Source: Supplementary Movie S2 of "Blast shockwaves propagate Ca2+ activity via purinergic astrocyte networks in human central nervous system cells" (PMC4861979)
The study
The authors use a pneumatic device to deliver a blast-like pressure transient with shear forces (peak about 6 atm, over within about 2 ms) to one well of a 96-well plate on a microscope. They image calcium in dissociated cortical cultures from human fetal tissue and from embryonic day 18 Sprague Dawley rats.

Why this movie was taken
It is the rat example, to be compared with a human culture in Movie S1. The cells, cultured 2 to 4 weeks, are loaded with the calcium dye Fluo-4 (greyscale, brighter when calcium rises). There is one panel, and no cell-type marker is shown. In the methods, images are taken every 1 to 3 s, with about 100 s of baseline before the blast and imaging for 10 min. The movie has no printed clock, and its exact interval and blast frame are not stated. The caption is only a number; the rat identity comes from the text. Scale bar 50 µm.

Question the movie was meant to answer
Does calcium change in rat cortical cells exposed to simulated blast, and if so where, when and for how long?

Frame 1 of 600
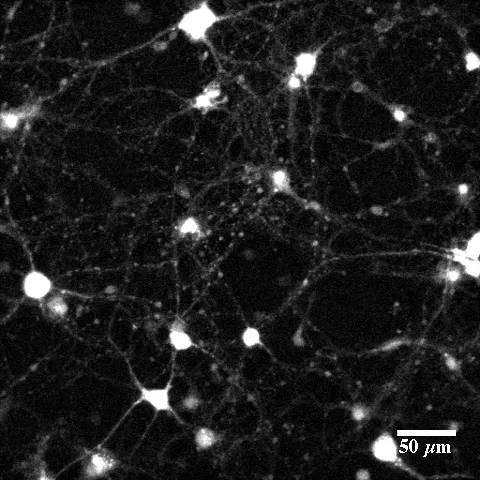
This is a living cortical network from embryonic rat, regrown in a dish for two to four weeks until its neurons rewired among supporting glia. Neurons normally hold cytosolic calcium near 100 nM, far below the millimolar level outside, using membrane pumps, exchangers and the ER. Firing opens voltage-gated channels and glutamate receptors, giving brief rises, while astrocytes mostly release calcium from the ER through IP3 receptors and can pass waves to neighbours through gap junctions and ATP. The blast will test whether a millisecond of pressure and shear can trigger either route, or tear membranes and let calcium in.

The culture is presumably at rest, before the blast. Rounded or multipolar somata extend long, tapering, branching processes, some beaded, that cross the gaps between cells, so most of the bright cells are probably neurons. Fainter, flatter or spindle-shaped bodies among them may be glia, and the few clumped, granular cells may be unhealthy. Fluo-4 is not ratiometric, so a bright soma may reflect thickness and dye loading as much as calcium. Many somata already look saturated, which could hide further rises there; dim cells and thin neurites have more room to report one.

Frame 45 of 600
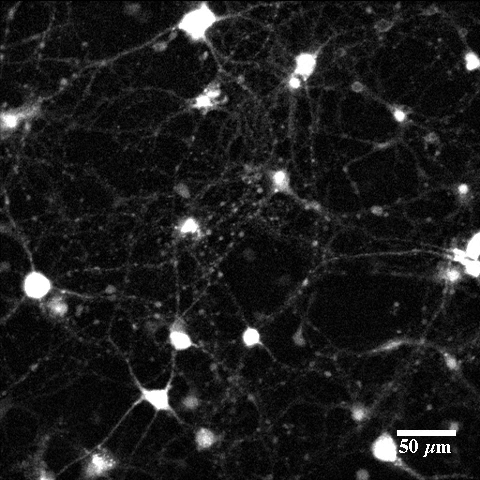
The network is holding its resting calcium steady, with entry and leak balanced by extrusion across the membrane and uptake into the ER. No soma, neurite or presumed glial cell shows a sustained rise, and no wave passes from cell to cell. The finest processes look marginally dimmer, but similarly across the field, which fits slight dye bleaching or a small focus change better than a fall in calcium.

Rat cortical cultures of this age often fire in synchronized bursts, which raise calcium in many neurons together for seconds. None is evident here, so this network is probably quiet or bursting only rarely, although a very brief transient, or one inside a saturated soma, could be missed. The neurites also remain continuous and in place, with no sign of mechanical disturbance. This is probably still the pre-blast baseline, and it gives a stable reference for judging any later rise in the dim cells and processes.

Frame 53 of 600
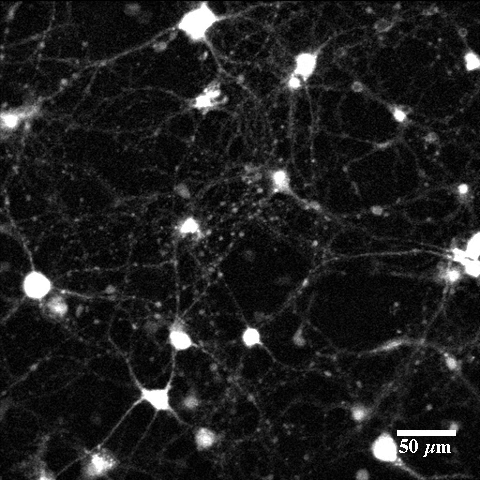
The network still holds resting calcium: no soma, neurite or presumed glial cell shows a rise that lasts, and nothing spreads between neighbours. Pumps, exchangers and ER uptake are presumably still matching entry and leak.

The whole culture looks a few percent brighter at the end of the interval, but dim somata, bright somata and thin neurites all change together and the same flicker recurs every few frames. Calcium entry would single out particular cells or processes, so this is an imaging fluctuation and not signalling.

No cell body shifts position, so nothing here suggests that a pressure pulse has struck. The methods' baseline of roughly 100 s also makes continued pre-blast rest the likeliest reading, and the processes remain continuous.

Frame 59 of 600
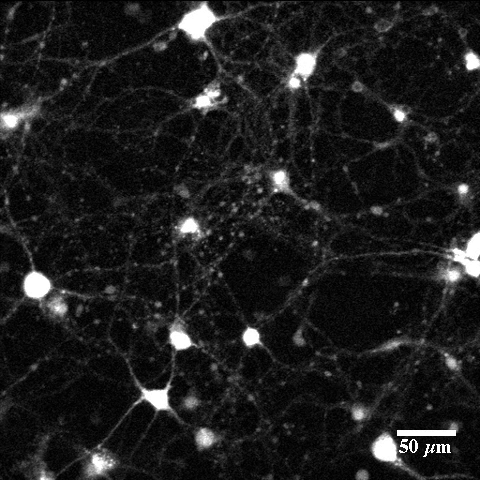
The network stays at resting calcium. The dim somata, presumed glia and thin neurites, which have the most room to brighten, hold their levels apart from flicker shared by the whole field, and nothing spreads between neighbours. The slightly fainter look at the end belongs to that shared flicker and not to a fall in calcium.

Voltage-gated or glutamate-driven entry, or a membrane tear, would usually show within a frame or two and would be confined to the cells involved; astrocyte IP3 release would follow within several seconds. Neither pattern is present. If the 600 frames span the 10 min recording, each lasts about 1 s and a 100 s baseline would end near frame 100, so this is probably still pre-blast rest.

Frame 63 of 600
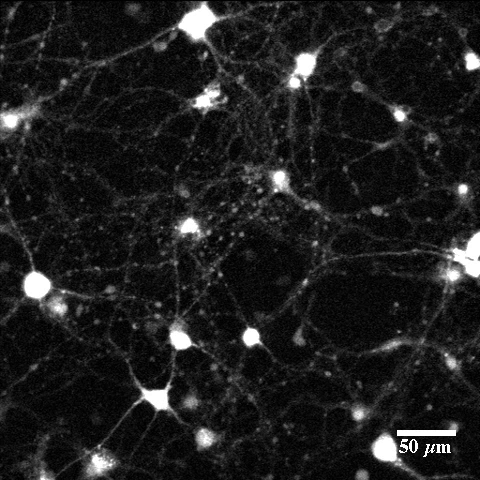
The network remains at resting calcium, with no visible response in neurons or presumed glia. The spindle-shaped cell that is probably glial does not brighten beyond the shared flicker, and no signal travels from one cell to the next.

Somata and fine fibres alike, including the process rising from the large round soma, end about 5% brighter together. A synchronized burst would also raise many cells at once, but it would affect neurons much more than this, decay over seconds, and leave cell-free gaps dark; here the change is the size of the ordinary frame-to-frame variation. Very weak activity in single fibres cannot be excluded.

Continued pre-blast rest remains the likeliest reading.

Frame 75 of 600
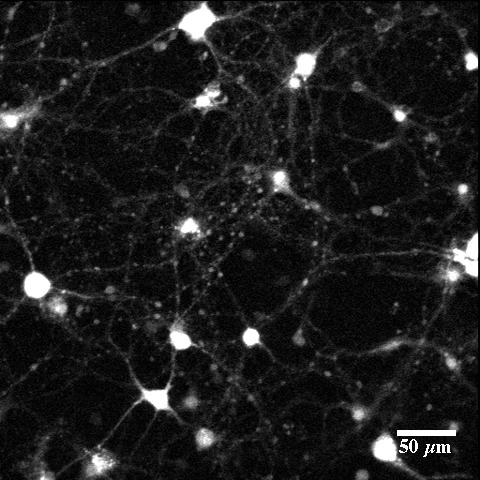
The network stays at resting calcium. No dim soma, presumed glial cell or neurite brightens and stays bright, and nothing spreads from cell to cell, so cells are probably still balancing entry against extrusion and ER uptake.

Neurites, somata and background all end about 6% fainter together, within the flicker seen throughout, so neither the fine mesh nor the branched process below the small bright neuron has lost calcium of its own. No varicosity clearly grows, which would be expected of injury-type beading. A thin blank strip at the field's edge suggests the images were realigned after a small sideways drift of the preparation.

That drift could be thermal or mechanical and does not by itself mark the blast. With no calcium response or broken processes, late baseline remains the likeliest reading.

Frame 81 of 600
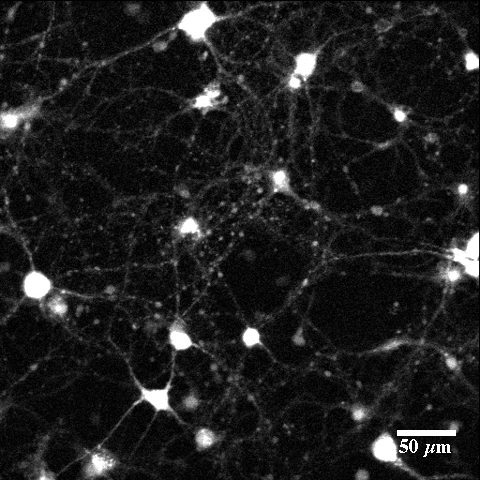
The network still sits at resting calcium, with no soma or presumed glial cell showing a rise that lasts, and no wave passing between cells.

The thin processes look clearer at the end, including the branched process below the small bright neuron, but dim somata and distant cells brighten by a similar few percent in the same frame, and the level goes up and down between frames without a steady trend. A burst would raise calcium in selected neurons within about one frame and then decay, so this shared flicker says little about calcium.

The branched process stays continuous throughout, so it has neither retracted nor broken. With processes intact and no calcium response, the cells are probably still in pre-blast rest.

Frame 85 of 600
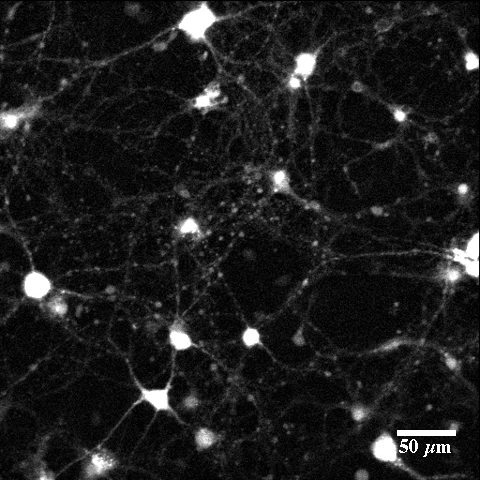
The network stays at resting calcium, and nothing here counts as a response. Dim somata, the probable glial spindle cell and the varicosities along the tapering central neuron show only the shared flicker, and no rise passes between neighbours, so extrusion and ER uptake are presumably still balancing entry.

The slightly fainter mesh beside the clumped, granular cell is within that flicker. The branched process below the small bright neuron stays visible along its side branch, and the small puncta around the central neurons hold their size and place; they could be varicosities or debris, but they are not newly forming beads, which in injured axons can follow calcium overload. Intact processes and steady calcium still point to pre-blast baseline.

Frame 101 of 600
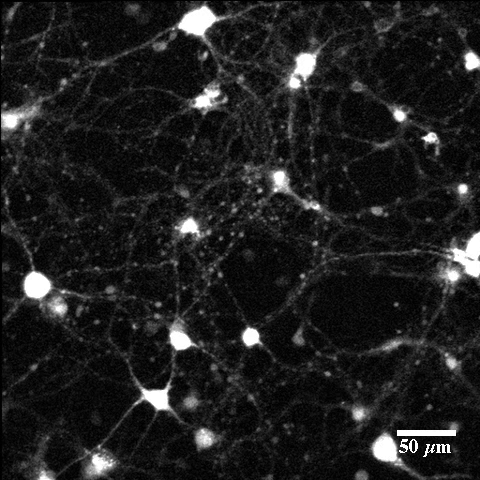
The culture has just been struck and the first calcium rise has begun, at separate local sites. In frame 100 cell bodies are jolted, two of them by about 1 µm and back within one frame, and the realignment strip jumps to the opposite edge. Fluo-4 rises in the same frame. The small dim cell beside the small bright neuron more than doubles by frame 101 together with its hooked process; a small body on the tapering process of the central neuron and the process around it rise by about half; and a fibre below the paired bright somata rises by a similar share.

The blast has therefore almost certainly arrived at frame 100, which matches the 100 s baseline at about 1 s per frame. The jolt may blur fine tips, but it cannot light these sites so strongly while other cells keep their levels and stay bright afterwards. All three starts lie in processes or a small cell and not in large somata, so shear probably acts first where membrane is thin or curved, by opening mechanosensitive channels, tearing small pores or releasing ER calcium. Most somata and the probable glial spindle cell have not responded.

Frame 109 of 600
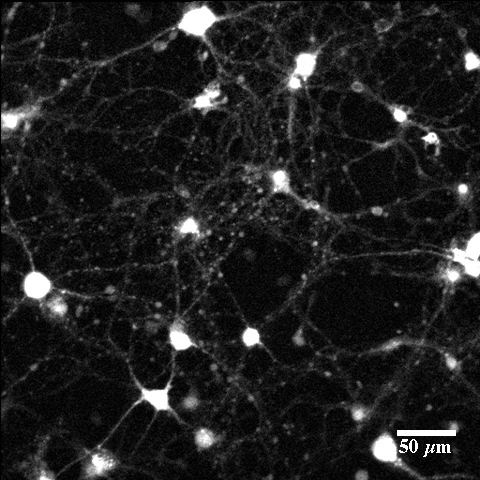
The calcium rise spreads from where it began into neighbouring cell bodies. The small hooked cell stays at its peak, more than twice its resting level, and the rise now enters the adjacent small bright neuron: its process facing the hooked cell climbs first, its soma is half-way up by frame 107, and the branched process on its far side starts to follow. In the same seconds calcium moves from the central neuron's process into the rim of its soma, and from the fibre below the paired somata up to those somata. A process on the far side of the central neuron also begins to rise.

Each front covers 30 to 40 µm in about 6 or 7 frames, roughly 5 µm per second if frames are 1 s apart. That is too slow for action potentials, which would fill connected processes within a frame. It fits an ER release wave, calcium entering at a damaged spot and spreading along the process, or a diffusing messenger such as ATP; astrocyte waves in culture run at about 9 to 23 µm per second (PMC5640625). Focus cannot give this order from cell to cell. The probable glial spindle cell and most distant somata still do not respond, and processes remain continuous.

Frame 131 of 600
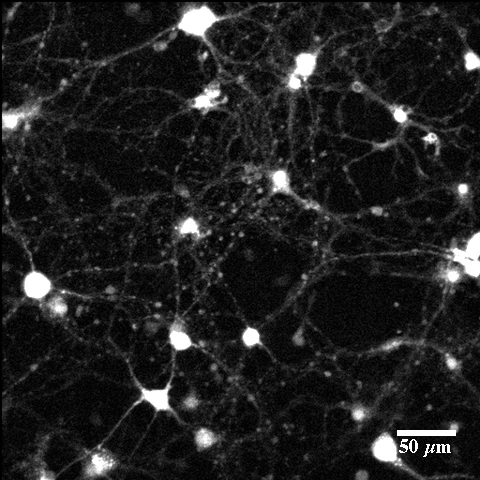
The response is still spreading through the small bright neuron while its starting sites recover. Calcium reaches the branched process below that neuron, half-way up near frames 109 to 113, then the process and round, ring-like body farther up the chain, half-way up near frame 119, so the front continues at about 4 µm per second. The process on the far side of the central neuron stays raised.

The hooked cell, the central neuron's process and the fibre below the paired somata have all begun to decline from their early peaks. Pumps and ER uptake are probably already clearing calcium at the original sites as later ones fill. The ring-like look of the hooked and round bodies may come from dye excluded from a vacuole or nucleus, and both rings were present before the blast.

Many other cells, including the probable glial spindle cell and the neurons on the far side of the culture, change little beyond the slight brightening of the whole field. The response is thus a patch of connected cells and not a culture-wide wave, and continuous processes show no gross shear damage.

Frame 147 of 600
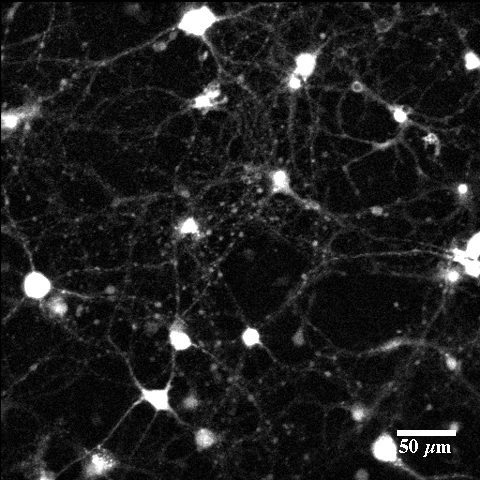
The patch of responding cells is now recovering in some places and still filling in others. The hooked cell falls further, to about half its peak rise by frame 150, and the central neuron's process does the same. The fibre below the paired somata is almost back to its resting level. The small bright neuron holds a plateau, about 30% above rest in its soma and 50% in its branched process, and the round body up the chain is still climbing.

This staggered order suggests that calcium keeps being released or entering in the later cells after the original sites have begun clearing it. A minute-scale plateau is far longer than a neuronal burst and fits sustained ER release, store-operated entry or a slowly sealing leak.

Several fine fibres outside the patch look slightly fainter, in step with the whole field. The probable glial spindle cell and distant somata still mount no clear response, and the long processes remain continuous, without new beading.

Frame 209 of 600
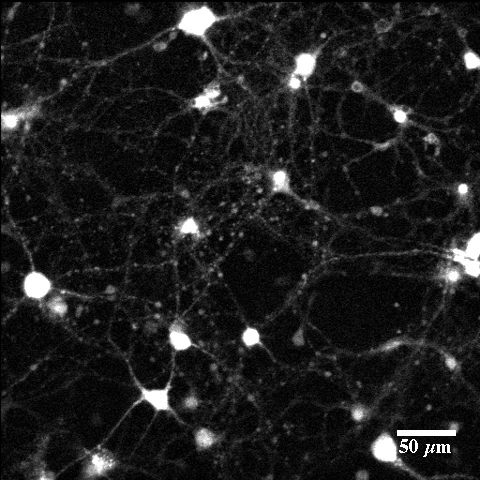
The responding cells begin to clear their calcium together over this minute. The small bright neuron, its branched process and the round body up the chain peak between about frames 140 and 180 and then turn down, though they remain 25 to 35% above rest at frame 209. The process on the far side of the central neuron also starts to fall. The central neuron's own process is nearly back to rest, and the fibre below the paired somata has recovered fully.

The hooked cell keeps falling too, by about two thirds of its peak rise, while keeping its outline. Because it shares the time course of recovering neighbours and is returning toward the level it had before the blast, calcium removal explains its fading better than bleaching or dye loss.

Cells outside the patch stay close to their resting levels, although the small round cell at the end of the chain from the central neuron and the dim cell beside the large multipolar neuron have drifted up slightly. Neurites remain continuous, without new beading or retraction.

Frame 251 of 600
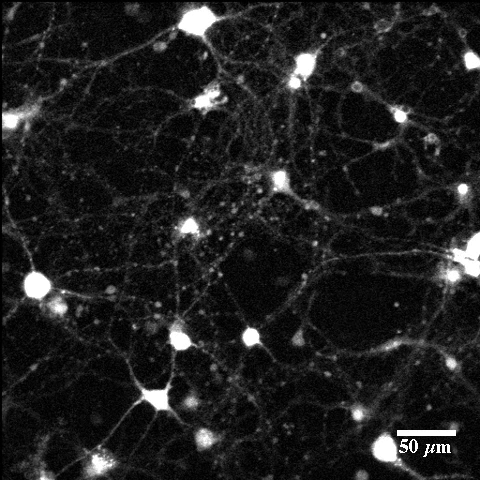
Recovery continues through the patch that responded. The process on the far side of the central neuron is now back at its resting level. The round body up the chain and the branched process below the small bright neuron have lost roughly half of their peak rise, and the soma of that neuron is following more slowly. The hooked cell declines further and more gently. Pumps, exchangers and ER uptake are therefore still working in cells that carried raised calcium for more than two minutes, if frames are about 1 s apart.

The dim teardrop-shaped cell beside the central gap looks brighter at the end, but a free particle is drifting across it, so this is not good evidence for a calcium rise. The long spindle-shaped cell that is probably glial neither brightens clearly nor passes a signal to its neighbours.

Long neurites remain continuous without new beading, so the prolonged rise has not visibly damaged them.

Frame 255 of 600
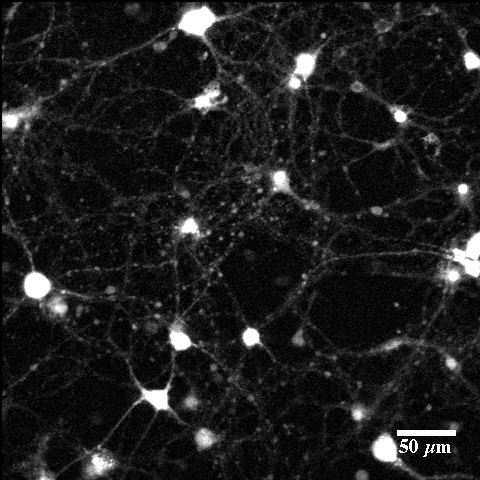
The small bright neuron and its branched process still hold calcium above rest, and these four frames show only a brief slice of their slow recovery. The hooked cell also remains raised and keeps its outline. The differences from frame to frame are the size of the flicker shared by the whole field, so they do not mark a new event.

No soma, neurite or presumed glial cell gains a new rise, and nothing passes from one cell to the next. Four frames would reveal the start of a synchronized burst, and none is seen; the response has not been followed by renewed firing here. Long fibres stay continuous.

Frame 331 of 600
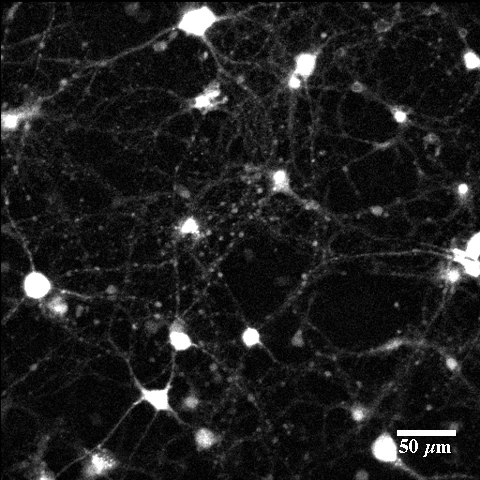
The patch of responding cells comes close to its resting calcium. Over these 76 frames the branched process below the small bright neuron and the round body up the chain lose most of their remaining rise, the soma of that neuron follows, and the hooked cell returns to the faint ring it was before the blast. At about 1 s per frame, recovery has taken three to four minutes in these cells, compared with well under a minute in the fibre below the paired somata.

The hooked cell does not fall below its original level, which argues against a burst cell that lost its dye. The membranes of the responding cells were probably not left with a lasting leak, and extrusion and ER uptake could restore the balance.

No second wave appears. The probable glial spindle cell and distant somata stay near rest, and long neurites remain continuous without new beading.

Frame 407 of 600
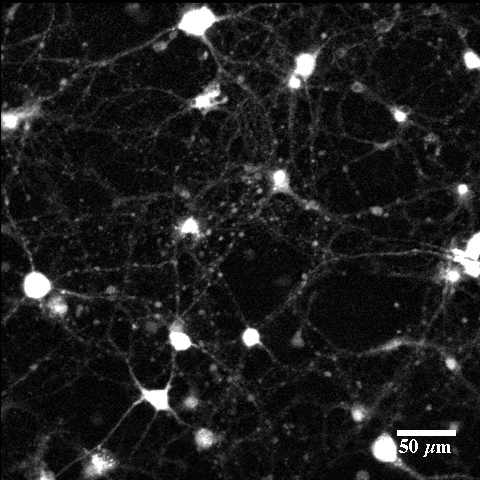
The cells that responded complete their recovery. The small bright neuron, its branched process and the round body up the chain settle within a few percent of their pre-blast levels, and the hooked cell stays a faint, broken ring as it was at the start. The branched process has not retracted: its loss of contrast is the end of its calcium rise.

Other cells begin to differ. The dim teardrop-shaped soma starts to fade, while the dim rounded cell beside the large multipolar neuron is slightly brighter than before the blast and edges upward at the end. Fading in one cell could be dye loss, movement out of focus or lower calcium, and Fluo-4 alone cannot separate these.

About 300 s after the blast, at 1 s per frame, there is no new beading and no broken main neurite. The stimulus probably neither tore many membranes nor released enough ATP or glutamate to recruit the whole culture.

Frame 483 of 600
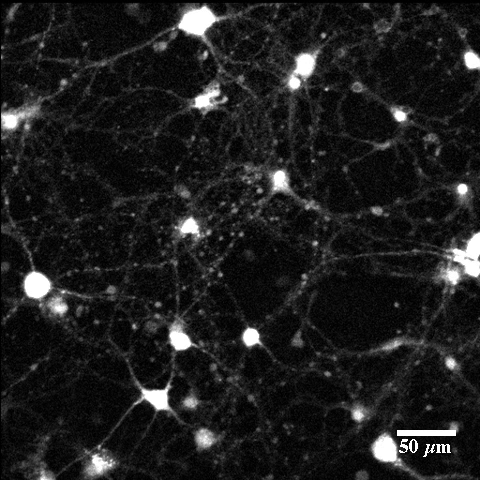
A slow second change appears in selected cells after the first response has cleared. The dim rounded cell beside the large multipolar neuron climbs by nearly a tenth. The central neuron, the small bright neuron's branched process and the small round cell at the end of the central neuron's chain rise by a few percent, while the average for the field hardly moves. The onset is gradual, with no front passing between neighbours.

This could be a slow calcium rise as extrusion or store filling weakens, for example under metabolic load or light exposure, but gradual movement in focus remains possible. The teardrop-shaped soma goes the other way and keeps fading, so whatever is happening differs between cells. The hooked cell stays at its pre-blast level.

The main neurites remain continuous without new beading more than six minutes after the blast at about 1 s per frame, which argues against widespread membrane tearing.

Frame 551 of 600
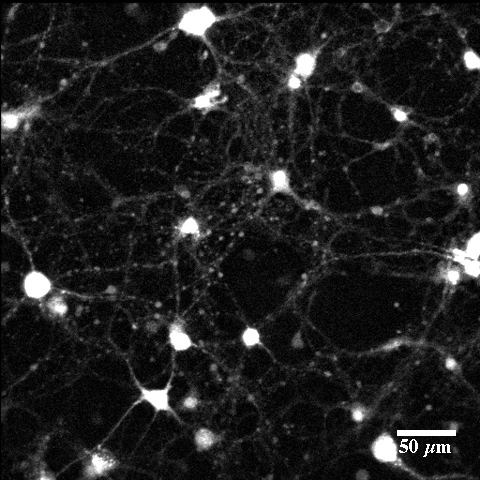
The slow second rise strengthens in selected cells. The dim rounded cell beside the large multipolar neuron and the small round cell at the end of the central neuron's chain gain about a tenth. The small bright neuron's branched process, the round body up its chain and the process on the far side of the central neuron, all part of the earlier response, rise by a similar or larger share. Cells close by behave differently: a larger, granular-looking soma near the dim rounded cell does not brighten and the teardrop-shaped cell fades further. A focal shift alone would be less likely to sort neighbours this way, so a delayed, partial loss of calcium control in some cells is plausible, though unproved.

Near frame 489 the body of the hooked cell brightens abruptly while its hook dims. The total signal hardly changes, so material probably shifted within it and this is not a second calcium response.

Main neurites stay continuous more than seven minutes after the blast at about 1 s per frame, without new beading.

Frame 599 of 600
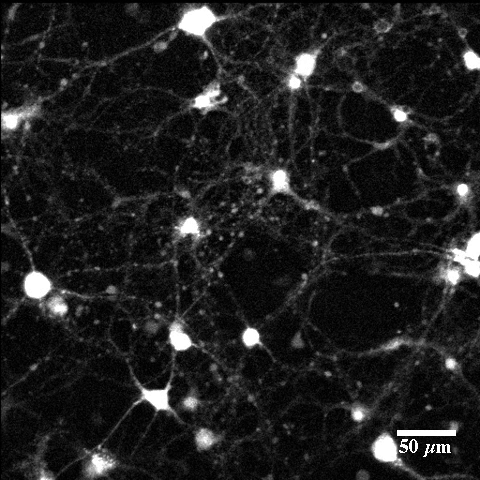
The culture ends brighter than it began, with the slow second rise on top of a small gain shared by the whole field. Neurites and most somata brighten by roughly 8% after about frame 545, but cell-free gaps brighten too, by nearly 5%, so part of this is probably imaging and not calcium. Some cells go well beyond it since the blast: the dim rounded cell beside the large multipolar neuron and the small round cell at the end of the central neuron's chain finish about 40% above their pre-blast levels, and the small bright neuron, its branched process and the round body up its chain rise again. The teardrop-shaped cell stays dim.

These cells may be slowly losing calcium control after the blast or under prolonged imaging; focus and illumination cannot be fully excluded. The first response, in contrast, is well supported: it began at frame 100 at a few local sites, spread along connected cells and cleared within minutes. The main neurites are unbroken about eight minutes later at 1 s per frame. Saturated somata and a single focal plane could still hide responses.

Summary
Embryonic rat cortical neurons, regrown into a network among presumed glia, keep cytosolic calcium low by balancing entry and leak against extrusion and ER uptake. Through frame 99 they rest, apart from flicker shared by the whole field.

In frame 100 cell bodies are jolted by about 1 µm, and calcium rises in the same frame at three separate sites: a small cell with a hooked process, the process of the central neuron, and a fibre below the paired bright somata. Over the next 20 frames the rise moves from these sites into neighbouring or connected somata, through the small bright neuron and its branches, and on to a round body up its chain, at about 4 to 6 µm per second if frames are 1 s apart. The fibre recovers within about 45 frames, but the small bright neuron stays raised for one to two minutes and takes about four to recover. The hooked cell returns to its pre-blast level. Most other cells do not clearly respond. From about frame 400 a slow second rise appears in some cells, and by the end the field as a whole is slightly brighter. Main neurites stay continuous.

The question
Yes: calcium changes in these rat cells, locally and transiently. The blast is not marked, but the one-frame jolt, the switch of the realignment strip to the opposite edge and the first calcium rise all fall at frame 100, as expected for a 100 s baseline at 1 s per frame. The rise peaks at about 160% above rest in the hooked cell and 30 to 70% in the processes and somata it reaches. Half of the rise is gone after roughly 25 to 50 frames at the original sites and after 120 to 180 frames in most of the small bright neuron.

Spread in a fixed order from cell to cell, followed by return to the starting level, fits calcium and not a focus change. In the human culture of Movie S1, the average signal nearly doubles within about three frames across most of the field and half of it decays in about ten frames, so the rat response here is much more restricted. One field from each culture cannot show that this is a species difference. Saturated somata could hide responses.

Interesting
The response begins in processes or a small cell and invades somata slowly. Action potentials would be much faster, and astrocyte waves in culture run at about 9 to 23 µm per second (PMC5640625). An ER release wave, calcium entering at a small shear wound, or diffusing ATP could explain it; I favour a local start followed by ER release, with moderate confidence. In earlier work on human cultures with a similar device, calcium responses needed shear, spread between cells, and were not accompanied by more membrane wounding (PMC3387147). Calcium-free medium, store depletion, purinergic blockers and a membrane-impermeant dye would separate these causes.

The small bright, branched cell holds raised calcium for minutes, which is unusual for a neuronal burst and may mean that it is glial. My confidence in its identity is low; staining for GFAP and a neuronal marker after imaging would settle it.

The late rise reaches about 40% above pre-blast levels in two cells while some close neighbours do not rise. It could be delayed loss of calcium control, a light or dye effect, or partly focus. My confidence in calcium is low to moderate. An unblasted culture imaged for the same time, with a ratiometric dye, would test it.

No synchronized bursts were found before or after the blast, although rat networks of this age often burst. Synapses may be immature or inhibited, or saturation may hide activity. Electrode recording, and bicuculline to block inhibition, would show whether the network can fire together.

